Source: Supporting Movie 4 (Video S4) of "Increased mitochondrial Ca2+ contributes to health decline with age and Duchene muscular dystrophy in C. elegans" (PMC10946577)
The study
The authors image calcium in the body wall muscle of living C. elegans, in ageing worms and in a Duchenne muscular dystrophy model, and test what calcium entry into mitochondria through the mitochondrial calcium uniporter (MCU-1) does there.

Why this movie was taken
It compares spontaneous calcium activity in body wall muscle of immobilised worms (day 4 of adulthood, held with polystyrene microspheres). Three panels: left, wild type (goeIs3; aceIs1); centre, dys-1(eg33), a dystrophin mutant; right, dys-1(eg33) treated with Ru360, an inhibitor of mitochondrial calcium uptake (10 µM, grown on it from egg). Green is GCaMP in the muscle cytosol; red is mito-LAR-GECO (mtGECO) in muscle mitochondria; both get brighter when calcium rises, and overlap looks yellow. Spinning-disk confocal, both colours recorded simultaneously, one image per second for 1 min, played at 10 frames per second. No clock is printed. Scale bar 5 µm.

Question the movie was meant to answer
How do cytosolic and mitochondrial calcium signals behave over time in each of the three conditions, and do the conditions differ?

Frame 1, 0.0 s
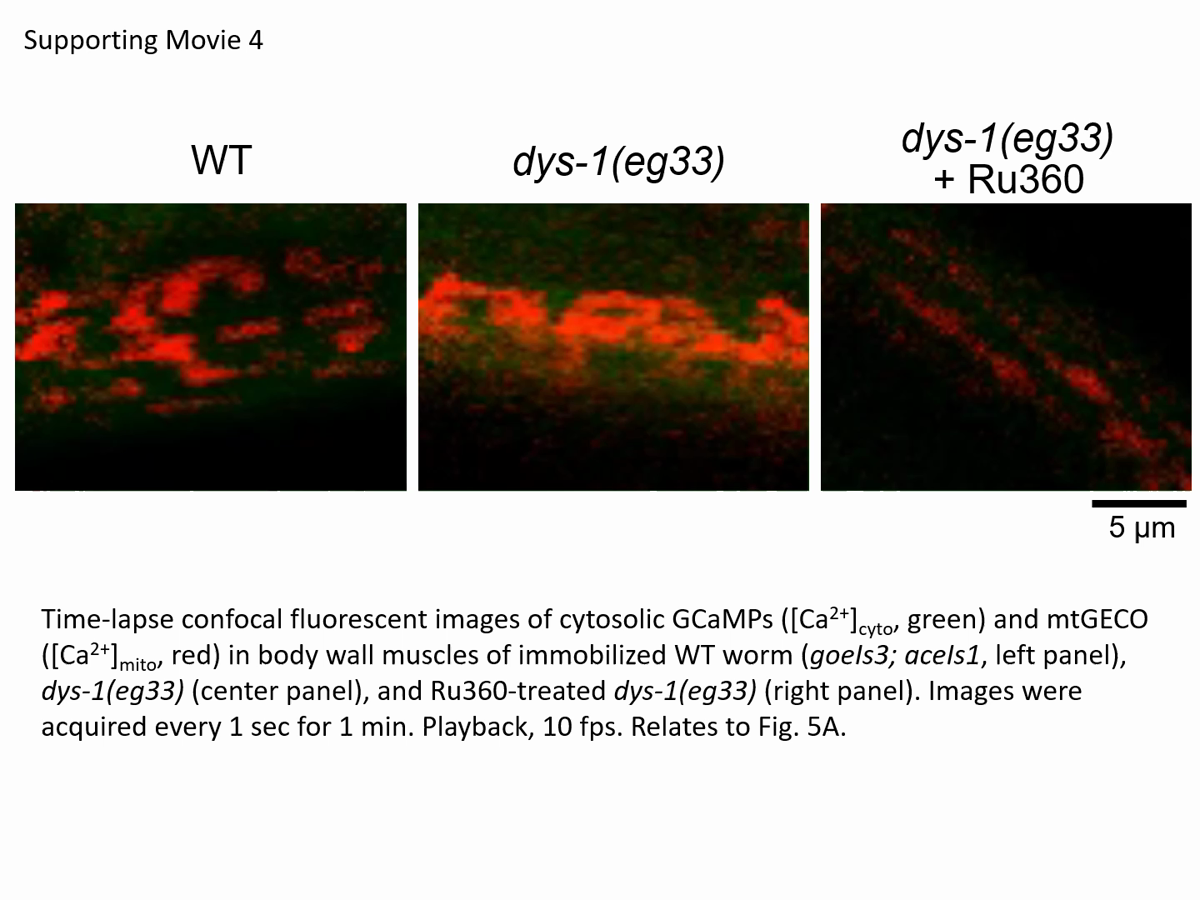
Body wall muscle cells drive the worm's crawling: motor neuron input depolarises them, calcium enters through voltage-gated channels and is released from the sarcoplasmic reticulum, and the myofilaments contract until pumps clear it. Mitochondria lying among and beneath the myofilaments take up part of each rise through MCU-1, driven by their membrane potential. Brief uptake is known to stimulate ATP production, whereas sustained loading can damage mitochondria. Dystrophin links the cytoskeleton to the membrane, and its loss in dys-1 is thought to disturb calcium handling; Ru360 tests how much of any matrix excess enters through the uniporter.

All three muscles start with low cytosolic calcium, since GCaMP is only a dim haze, slightly stronger in dys-1, so none appears caught in a large transient. The matrix differs more. Wild-type mitochondria carry moderate to strong mtGECO signal in separate, curved and elongated pieces; the dys-1 mitochondria form a dense, nearly continuous band, the brightest of the three; those in the Ru360-treated mutant lie in thin, faint rows along the cell. This fits mitochondrial calcium overload in dys-1 that Ru360 reduces, but a single-wavelength sensor also reports expression, mitochondrial mass and focus, so changes over time within each muscle will be stronger evidence.

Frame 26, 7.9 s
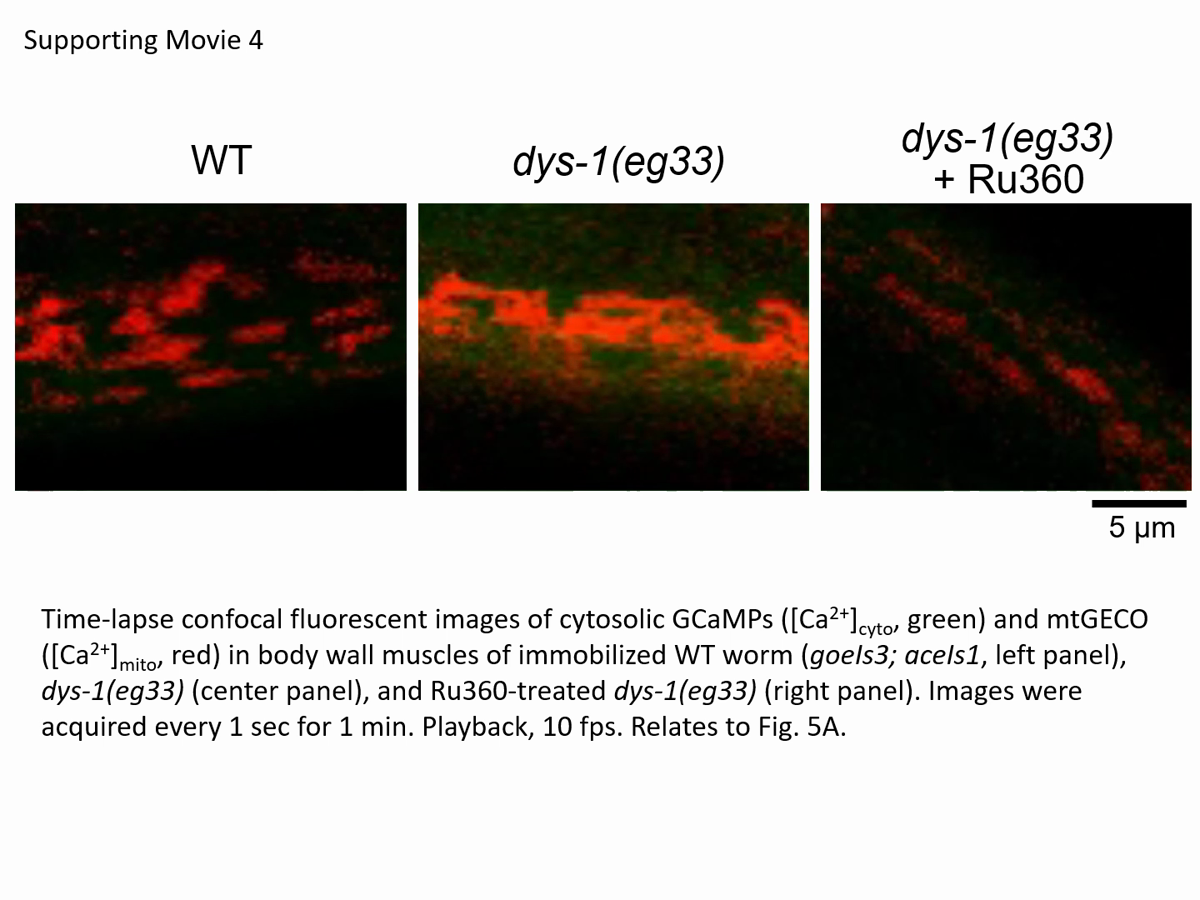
Wild-type muscle is still recovering as the movie opens: the faint GCaMP haze halves over the first few seconds and then stays low. The simplest reading is SERCA and plasma membrane pumps clearing the tail of an earlier rise, so this cell was not fully at rest at the start. Its mitochondria dim too, but more slowly: mtGECO falls by about 14% by 7.9 s and goes on falling after the cytosol has levelled off, which fits slow calcium efflux from a matrix loaded by that earlier rise. Bleaching could contribute. The arched mitochondrion loses its far limb more than its neighbours lose signal, while the tissue shifts by only about 0.1 µm, so a slight focus change probably adds to the fading there.

The dys-1 muscle shows no such settling: its GCaMP haze and its mitochondrial band both hold steady, consistent with a sustained matrix load rather than a passing transient. With Ru360, both signals remain low, with only flicker along the rows. No muscle fires a clear transient, so uptake during activity is still untested.

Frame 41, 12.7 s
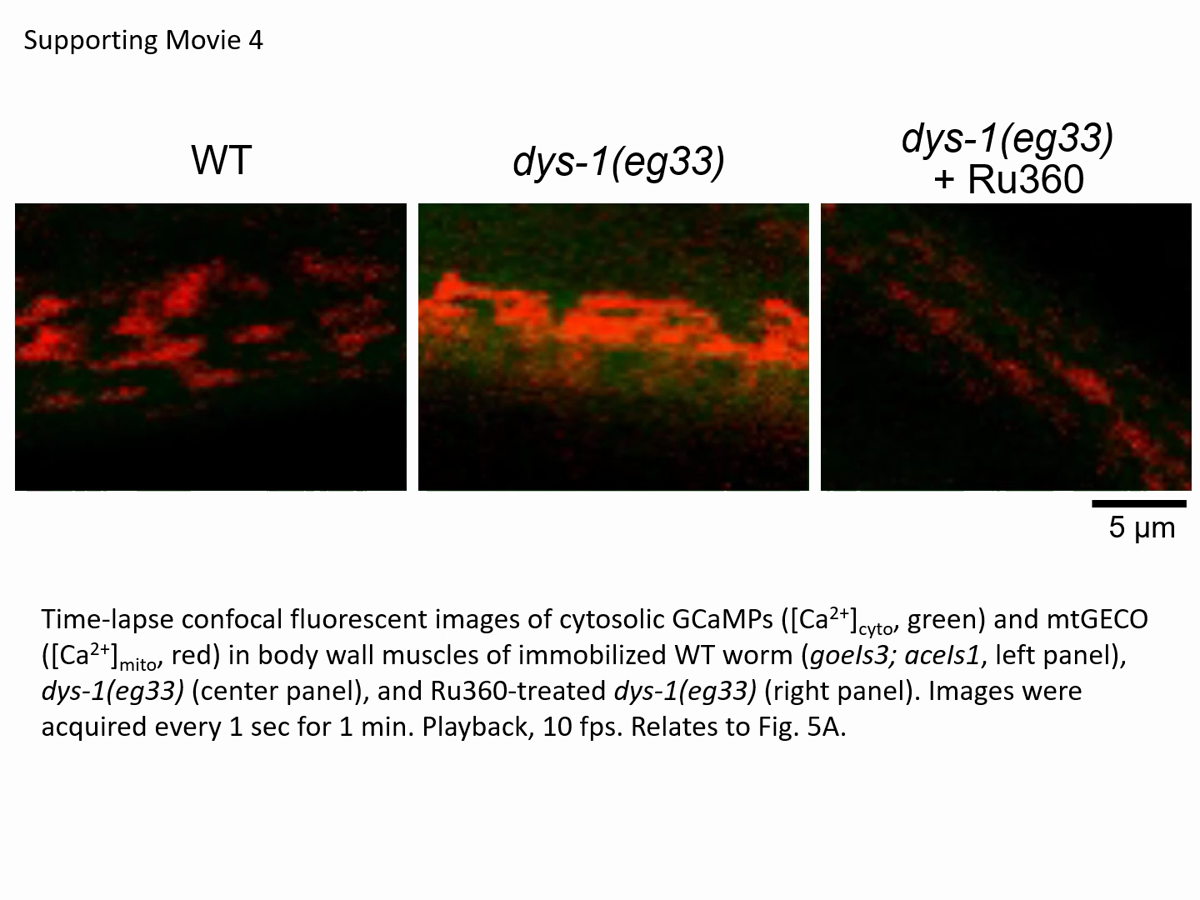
All three muscles stay near rest over these few seconds: no cytosolic GCaMP transient rises in any of them, and none visibly contracts. Wild-type cytosolic calcium remains low with no clear further fall, but its mitochondria keep dimming by another tenth, so mtGECO is now more than a fifth below its opening level. A fall that continues over a flat cytosol fits slow matrix efflux, with some bleaching or focus change possible. Small changes in mitochondrial outline look like slight movement or noise, not fission.

In dys-1, the mitochondrial band stays bright and the surrounding GCaMP haze persists. Holding that level without a visible transient suggests a steady state, in which uptake, probably driven by modestly raised cytosolic calcium, is balanced by efflux; the steady signal also argues that bleaching is mild, at least in that cell. A sensor near saturation would look this constant too and could hide further uptake. The Ru360-treated mutant keeps both signals low, and patches along its rows only flicker. The conditions therefore differ in resting level, and perhaps already in matrix dynamics, since only the wild-type matrix is emptying.

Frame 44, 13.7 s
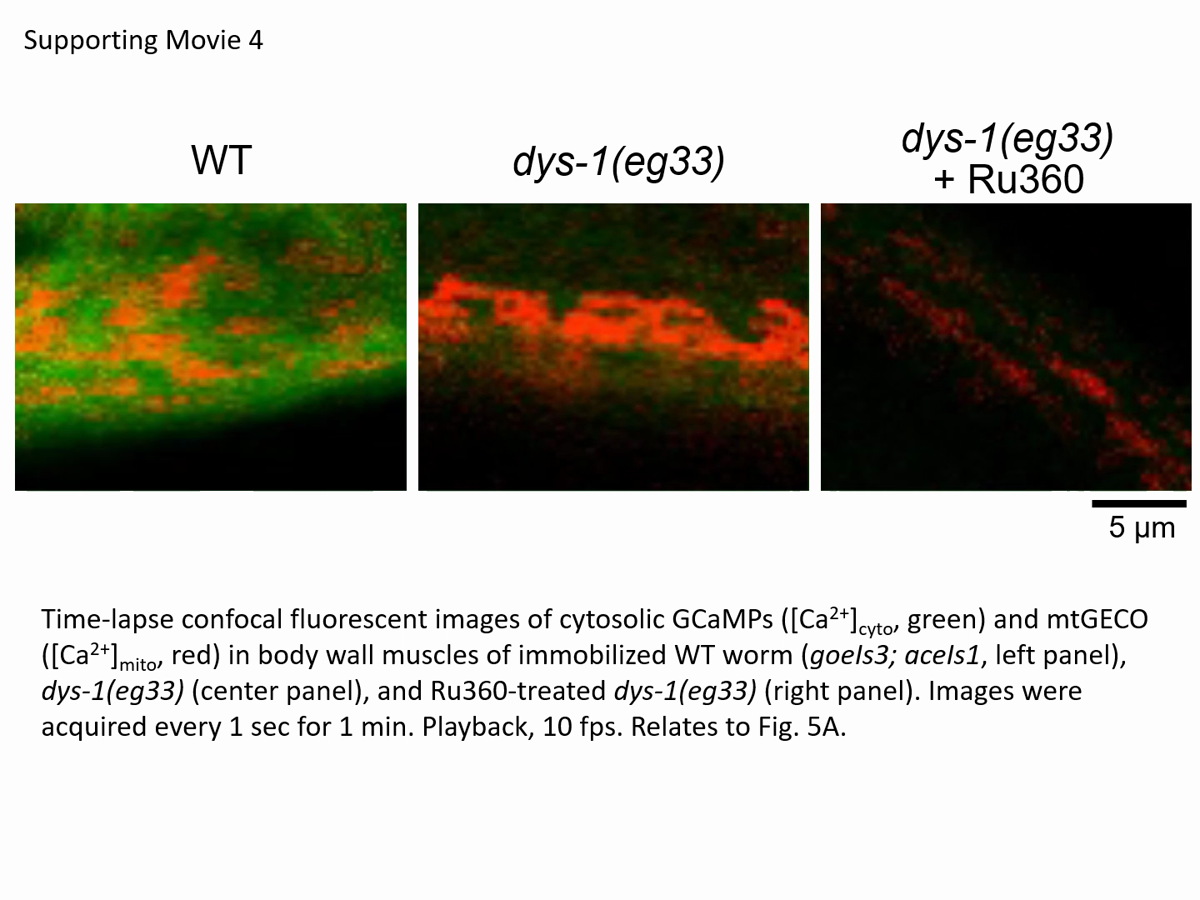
The wild-type muscle now fires its first clear calcium transient: within about one imaging interval, cytosolic GCaMP rises roughly tenfold across the visible muscle, right up to its edge. So broad and fast a rise fits membrane depolarisation opening the L-type channel EGL-19, which drives all-or-nothing action potentials in these cells (PMC11781704), probably with sarcoplasmic reticulum release through the ryanodine receptor UNC-68, rather than a slow leak. The mitochondria shift by a few tenths of a micrometre in the same interval, most of them along the cell, as a small twitch would move them.

The mitochondrial mtGECO signal rises by more than half at once, and extra faint pieces appear near the muscle edge. This probably includes early uptake through MCU-1, but signal in the same channel also rises in cytosol free of mitochondria, so bleed-through or out-of-focus light accounts for part of it; the next seconds must show what remains once GCaMP falls.

Neither dys-1 muscle fires: the untreated band and haze are unchanged, and the Ru360-treated cell stays low. The conditions now differ in activity as well as resting level, though one event could be chance timing.

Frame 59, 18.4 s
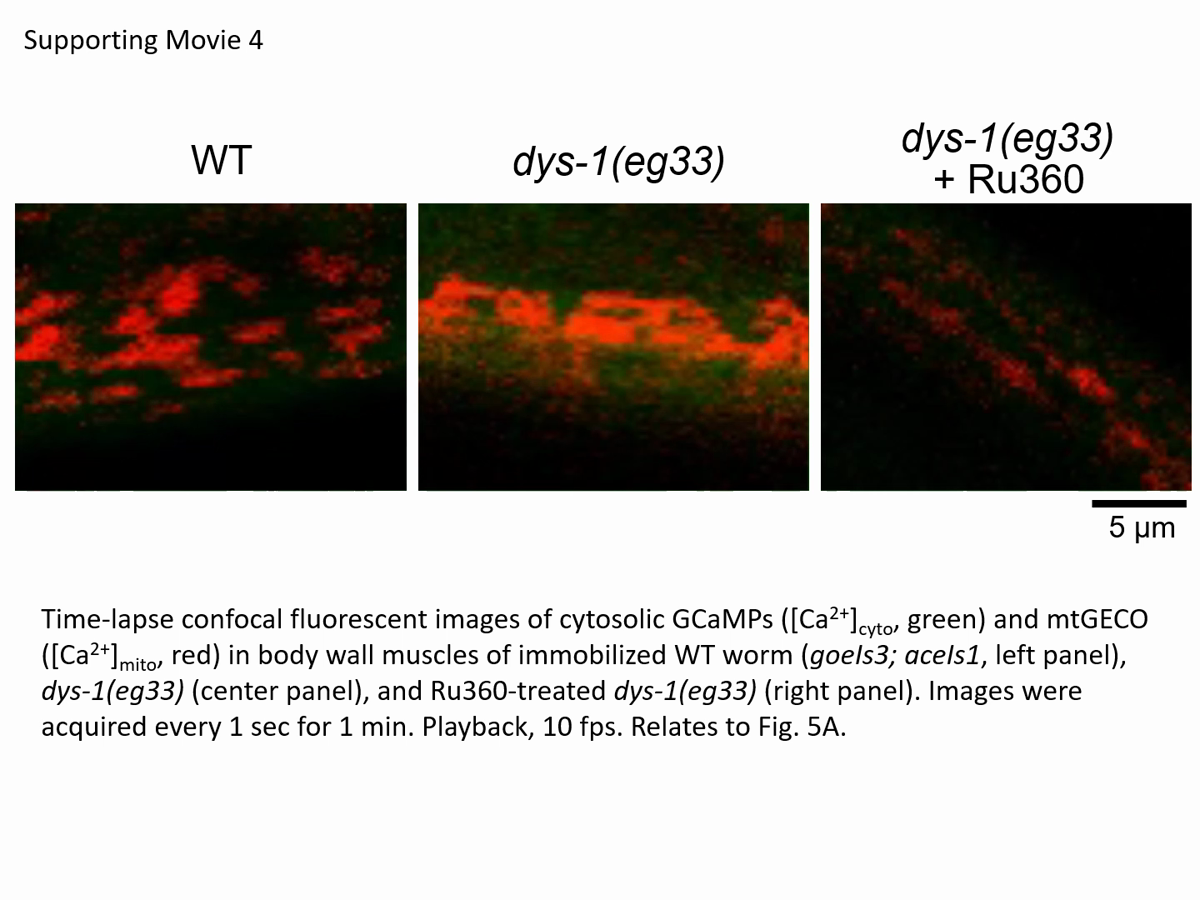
The wild-type muscle clears its transient within a few seconds: GCaMP stays high for about another second, falls steeply by 15.9 s and is almost back to rest by 18.4 s, with the last haze along the muscle edge. Rapid recovery means that entry and release have stopped and removal dominates, probably mainly through SERCA into the sarcoplasmic reticulum, helped by plasma membrane pumps and exchangers. The mitochondria slide back towards their earlier places as calcium falls, as expected if the small shift was a twitch.

The mitochondria took up calcium during the event. Once GCaMP has faded, mtGECO is still about a quarter above its level just before the transient, and the pieces near the edge remain visible, so overlap with bright GCaMP cannot explain the gain. Entry through MCU-1 followed by slow release would fit; slight focus change could alter individual pieces.

In dys-1, the haze and the loaded band stay unchanged. The Ru360-treated mutant remains low in both signals.

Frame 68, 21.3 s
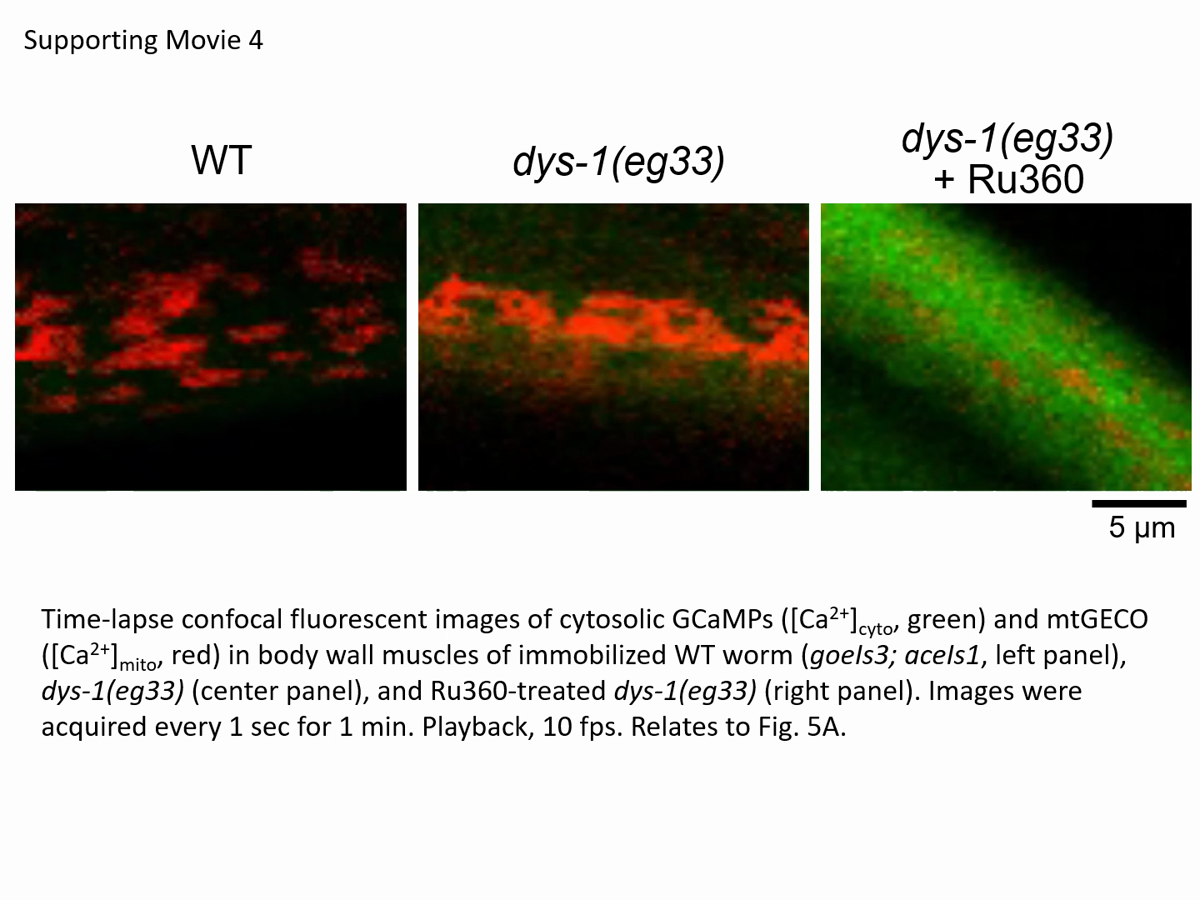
The Ru360-treated dys-1 muscle now fires its own cytosolic calcium transient: GCaMP is still low at 19.4 s, spreads through the cell by 20.3 s and is much brighter by 21.3 s, strongest along the cell's outer side. Calcium entry and sarcoplasmic reticulum release therefore still work without dystrophin and with Ru360 present. The rise spans at least two imaging intervals, slower than the wild-type one. Its mitochondrial rows shift by about half a micrometre at the same time, so the cell probably contracts. Fainter GCaMP beyond a dark gap could be a neighbouring muscle cell, also active.

Its mitochondria do not visibly load: mtGECO rises no more over the rows than over the cytosol between them, so the extra signal is overlap with bright GCaMP. This fits blocked MCU-1, though uptake may lag.

Wild-type cytosol finishes returning to rest, and its mitochondria now dim slowly, including the pieces near the edge, but stay above their level before the transient: the matrix empties more slowly than the cytosol. Untreated dys-1 is unchanged over its loaded band. The earlier silence of the treated mutant was a matter of timing.

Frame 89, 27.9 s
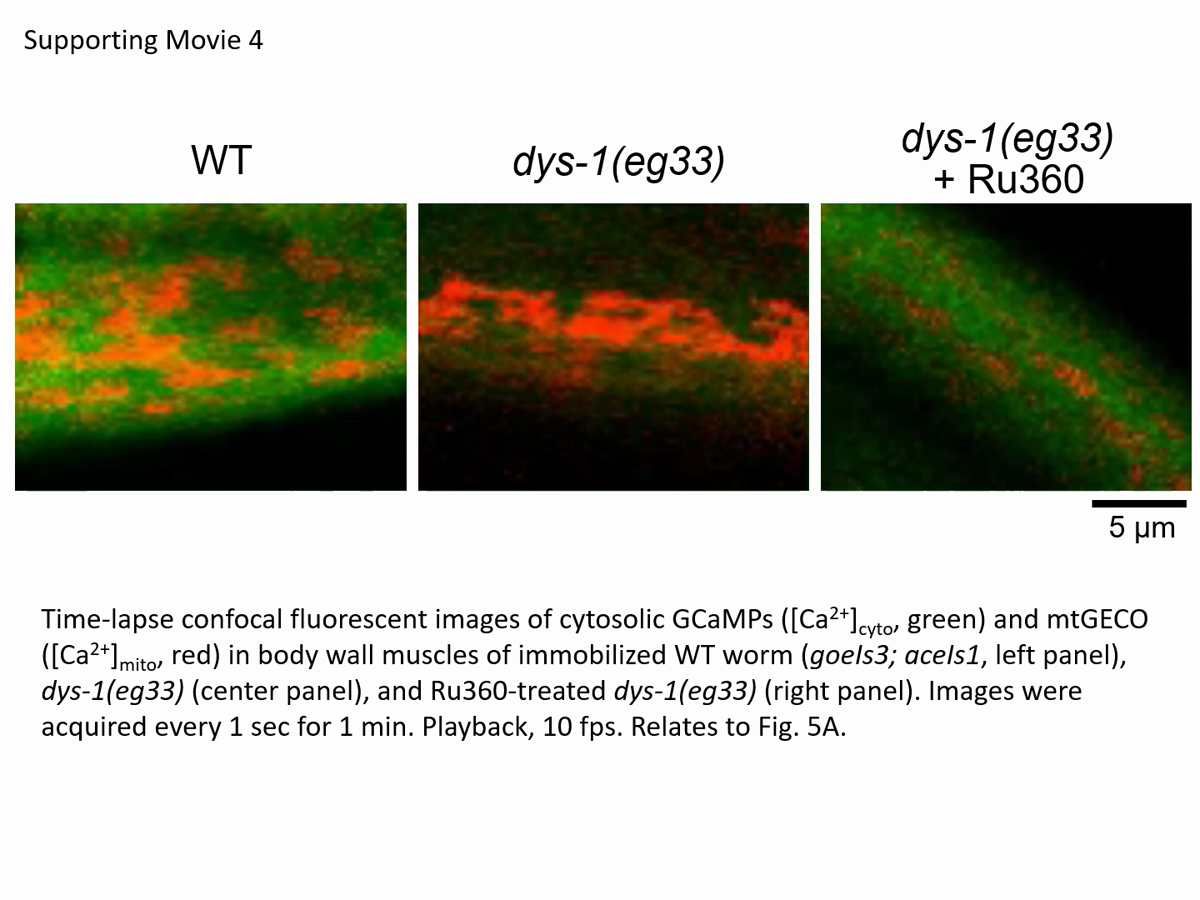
The wild-type muscle fires again: its cytosol stays at rest through 26.7 s, then GCaMP fills the visible cell by 27.9 s, about 14 s after its first transient. Full recovery followed by an equally abrupt rise fits discrete excitation through EGL-19 and UNC-68. Between the two events mtGECO drifted down to about its level before the first, so the matrix released what it had gained, but over some ten seconds rather than the few that the cytosol needed. It now jumps again; how much is uptake cannot be judged while GCaMP overlaps it. The mitochondria shift along the cell more than before, by up to about 0.9 µm, so the muscle twitches.

The Ru360-treated dys-1 muscle clears its transient more slowly: GCaMP peaks near 22 s, then fades gradually and is still at about half its peak at 27.9 s. Weak calcium removal, prolonged excitation or lost mitochondrial buffering could each explain this. As the cytosol dims, the mitochondrial rows reappear as faint patches without loading, which supports blocked uptake.

Untreated dys-1 still fires no transient; its haze is steady and its band stays loaded.

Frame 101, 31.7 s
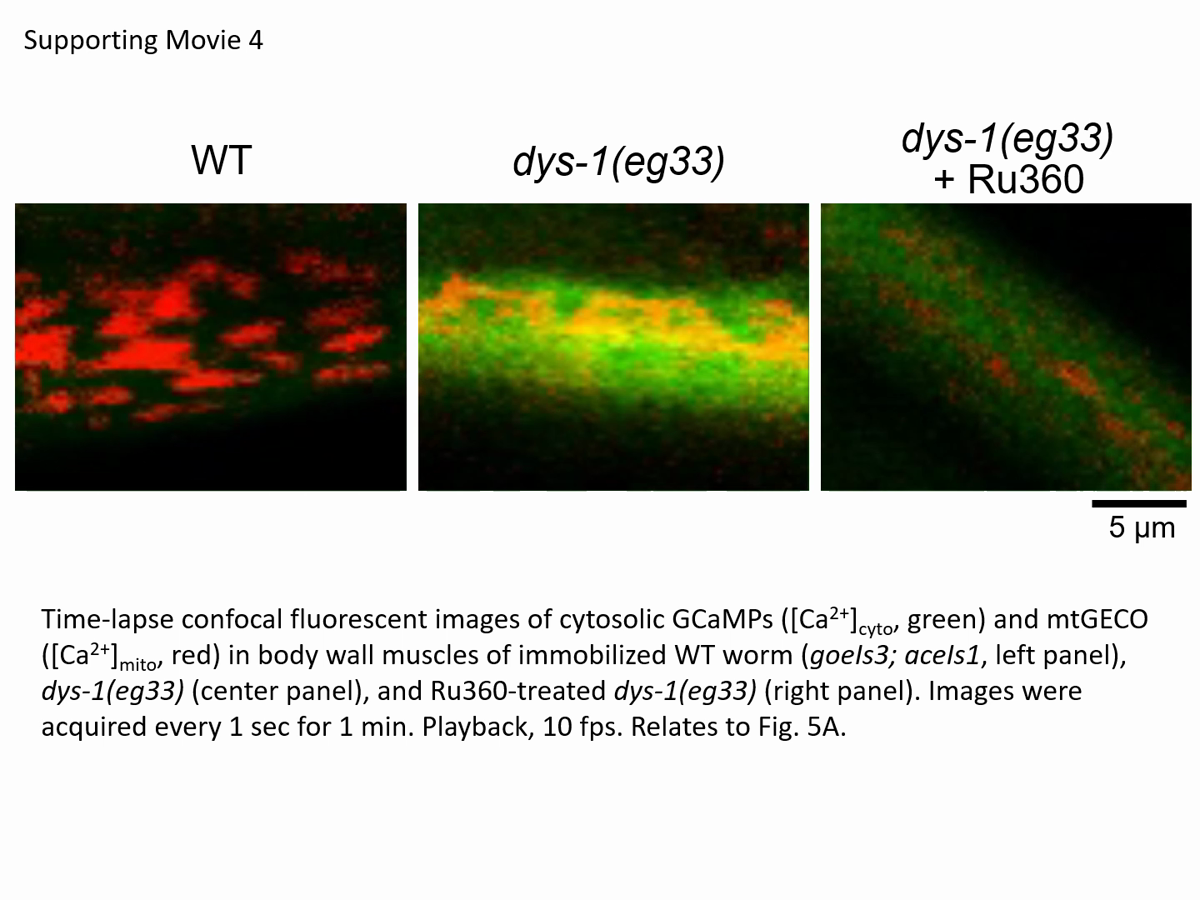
The untreated dys-1 muscle now fires its first clear calcium transient: GCaMP is only a weak haze at 31.1 s, then bright through and beside the mitochondrial band at 31.7 s. Excitation and calcium release therefore still work without dystrophin, and this cell's long silence was not an inability to fire. Only the first image of the rise is available, so its full speed cannot be judged. Any extra uptake cannot be read yet, because GCaMP overlaps a band whose mtGECO was already near the top of its visible range.

Wild-type muscle ends its second transient as it did its first, with GCaMP high until about 29.2 s and near rest by 31.7 s. Its mitochondria come out of it brighter: at the same low GCaMP, mtGECO is about a fifth higher than after the first transient, and the isolated pieces share the gain. A second uptake through MCU-1, added before the slow efflux is complete or simply larger than the first, would explain this.

The Ru360-treated muscle is still dimming about ten seconds after its peak, clearly slower than wild type, while its mitochondria remain faint. Lost uniporter buffering could contribute, but recovery in untreated dys-1 is the needed comparison.

